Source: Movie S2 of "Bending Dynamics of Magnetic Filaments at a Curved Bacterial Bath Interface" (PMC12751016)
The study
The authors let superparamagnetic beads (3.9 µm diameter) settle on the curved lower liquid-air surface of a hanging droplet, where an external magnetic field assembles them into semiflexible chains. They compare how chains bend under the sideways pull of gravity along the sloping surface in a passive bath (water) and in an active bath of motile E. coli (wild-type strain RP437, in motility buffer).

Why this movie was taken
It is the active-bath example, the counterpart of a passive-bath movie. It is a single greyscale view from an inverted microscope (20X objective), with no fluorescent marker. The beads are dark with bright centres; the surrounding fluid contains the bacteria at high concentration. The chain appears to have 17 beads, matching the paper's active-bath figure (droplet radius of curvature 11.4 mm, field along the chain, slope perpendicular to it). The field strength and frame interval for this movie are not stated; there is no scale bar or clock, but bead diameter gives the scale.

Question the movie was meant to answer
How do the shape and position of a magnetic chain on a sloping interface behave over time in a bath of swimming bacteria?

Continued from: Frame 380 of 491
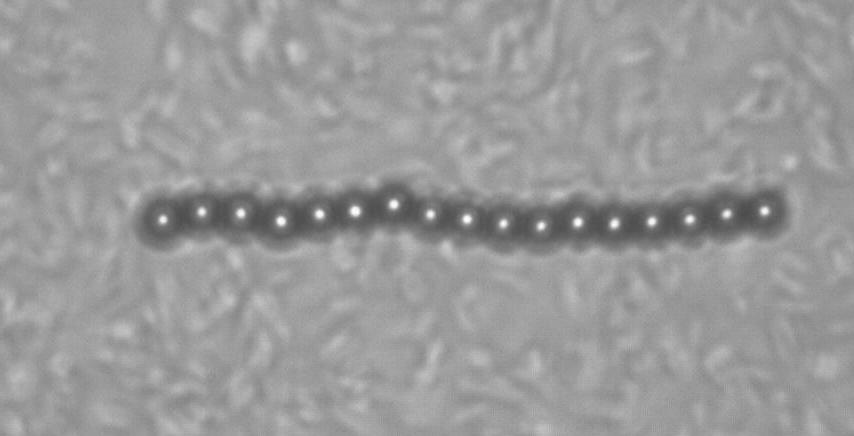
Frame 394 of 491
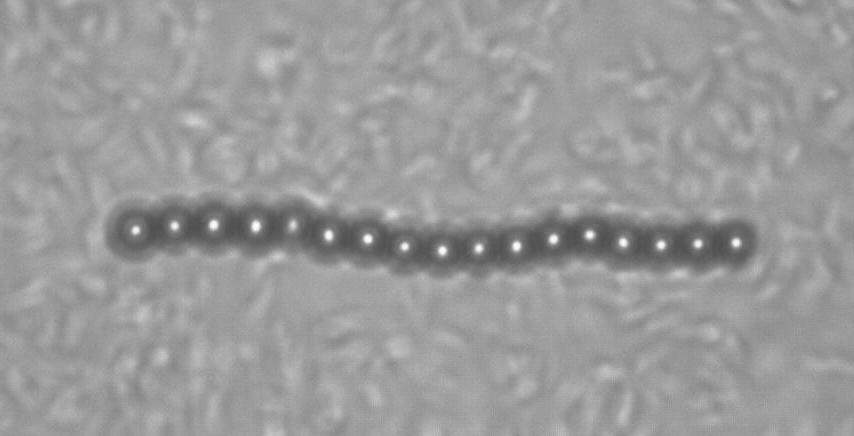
The bath passes the chain's bends along it rather than letting them fade. The far end moves 3.4 µm sideways, mostly by frame 389, while bead 5 briefly moves the other way, building a crest of about 2.4 µm there by frame 385. Bead 7, first to stick out, then moves 3.6 µm, and a new sag of 1.5 µm forms at bead 9 after the middle had nearly straightened. Magnetic realignment could flatten the crest, but the new sag probably needs uneven pushes or flow from swimming cells.

The steepest step shifts from beads 7–8 to 5–6. Bead 4's notch disappears although its wide spacing from bead 3 remains, so that irregularity does not fix the bend. All 17 beads stay joined.

Every bead ends displaced the same way, averaging 2.2 µm. A persistent bright object nearby, probably a cell or particle, moves similarly, and the bacteria on both sides drift about 1.1 µm the same way. Shared flow, or view movement, therefore probably supplies about half of this, leaving the rest to pushing or sliding. The object moves opposite to the chain's 3 µm lengthwise shift, so the chain moves along its axis through the bath.

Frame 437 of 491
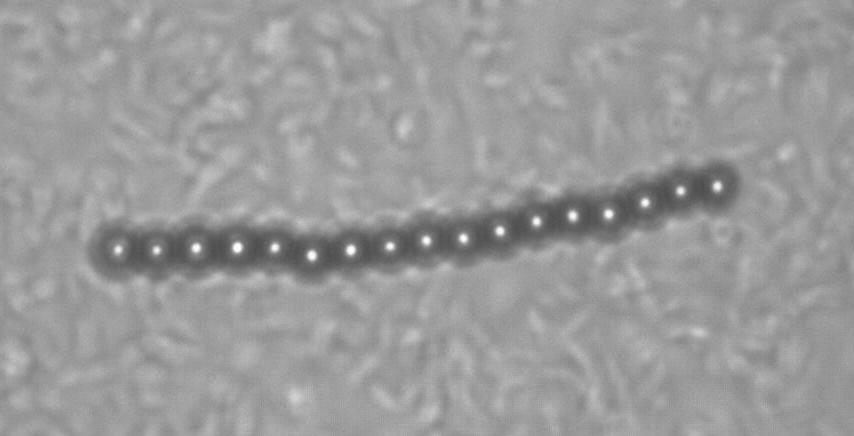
The bath swings the chain's far end sideways in two pushes, tilting the whole chain about 7°. Bead 17 moves about 3.4 µm by frame 408, drifts back about 1.2 µm by frame 423, then moves 3.7 µm onward, while beads 1–6 end about 2 µm the opposite way. The return is what magnetic realignment would produce; the second push turns the chain away from its near-level orientation, so it probably needs sustained pushing or flow from swimming cells.

The S becomes a one-sided sag, 3.3 µm deep near bead 11 at frame 408. It shrinks by frame 423, leaving a sharper 2 µm dip at bead 6, then broadens to 2.5–2.8 µm across beads 6–10. A steady side would suit gravity, but the chain's mean position shifts about 0.7 µm the other way, so downslope sliding is not supported. The 13–14 step heals and returns, and bead 6 ends as a notch, again favouring easily bent contacts there. All 17 beads stay joined.

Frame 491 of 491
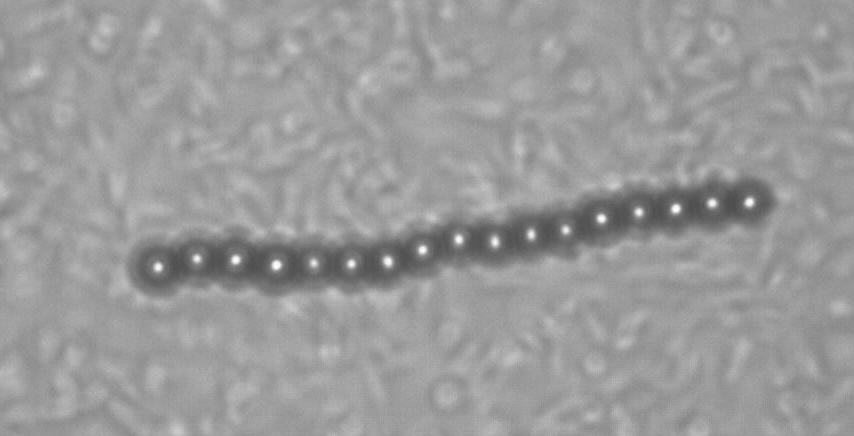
The bath sets the chain straight, then bends and tilts it again, so it fluctuates to the end rather than settling. Its 6° tilt is lost by frame 464 as the far end swings about 5 µm, consistent with magnetic realignment. Meanwhile the sag gives way to a 1.2 µm crest at beads 6–7, re-forms 2 µm deep at bead 10, and flattens to a slight zigzag. The tilt then returns, first through the far end and then a nearly 3 µm swing of bead 1, probably needing sustained bacterial pushing or flow.

Bead 6 again juts out within a 3 µm sag at frame 473, but by frame 482 the sharpest step, 1.7 µm, lies at beads 7–8. Easily bent contacts therefore probably bias bending without fixing it. A 2 µm sag remains at bead 7, with all 17 beads joined.

The chain shifts 4 µm lengthwise but only 0.9 µm sideways, all before frame 464. Gravity may favour sag or drift, but repeated reversals and pauses show no steady response to it here.

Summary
Motile *E. coli* stir the fluid around a chain of 17 magnetic beads. Bead attraction and alignment with the field hold the chain together and straighten it, while gravity should pull it down the sloping interface. Swimming cells probably supply the uneven pushes and flows that repeatedly bend it.

The chain begins as an S (frame 1), folds to its sharpest corner, about 60° at bead 6, by frame 6, largely straightens by frame 13, and arcs by frame 23. It forms its deepest V, about 4.7 µm, at frame 113, then bows the opposite way by frame 170. It sags about 2.3 µm at frame 293, is nearly straight at 316, and arcs the other way by 327. After frame 394 it twice tilts by several degrees, losing the tilt in between, and it ends with a 2 µm sag. The end contact opens by about 1.1 µm at frame 213 but closes by 215.

The chain's mean position moves about 7 µm sideways by frame 231, then about 11 µm back the other way by frame 491.

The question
The chain fluctuates without settling. S-shapes, arcs of either side and local kinks form, move along the chain and fade, and apart from that brief opening all 17 beads stay joined. Frames 1, 6, 113, 170, 293 and 327 show the range of shapes. Its position wanders along and across its axis, and the sideways drift reverses after about frame 231 (compare frames 1, 231 and 491).

The paper's passive movie (16 beads, no bacteria) makes the contrast clear. That chain keeps its bow on one side in all but one of 501 frames, sags about 1.4 µm and drifts steadily toward the same side, as gravity would produce. In the bacterial bath the bow lies about equally often on either side, its average is near zero, and no steady slide appears. Single-bead kinks, however, are nearly as large without bacteria (99% below 25°, against 29° here), so the whole-chain reversals and the few corners above 41° are the better signature of the bath. Field strength and frame interval are not given and may differ between the movies.

The movie answers the descriptive question clearly, but the cause only partly. Bacteria rearrange within about two frames, so individual cells cannot be followed. Bacteria 7–11 µm from the chain axis move weakly with the nearest chain segment (correlation about 0.3), but moving beads also drag fluid, so this does not show which pushes which.

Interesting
1. Bends recur near beads 5–7 and 13–14, and the centres of beads 3 and 4 stay about 10% farther apart than usual throughout. Those two beads have slightly broader outlines, so they are probably larger. I am confident of the wide spacing, but only moderately of weak sites. Bending is also uneven along the passive chain, so unequal beads or contacts, rather than trapped cells, could be enough. Test: track the same chain in water, then with bacteria, and compare where it bends.

2. The end contact opens and re-forms (frames 211–215) with a pale, cell-sized body in the notch. Wedging by a cell is possible, but the passive chain opens similar gaps at several contacts without bacteria, so confidence is low. Test: vary field strength and compare fluorescent motile cells with non-motile mutants at high frame rate.

3. Sideways, bacteria on both sides of the chain drift with it for part of the way (about 4–5 µm of its 8.6 µm between frames 231 and 316), so flow probably carries some of it, unless the view creeps. Lengthwise shifts of 3–4 µm (for example frames 42–78 and 327–380) are not shared, so the chain moves along its own axis through the bath. Confidence is moderate. Test: add tracer particles and a fixed reference, and repeat with non-motile cells.

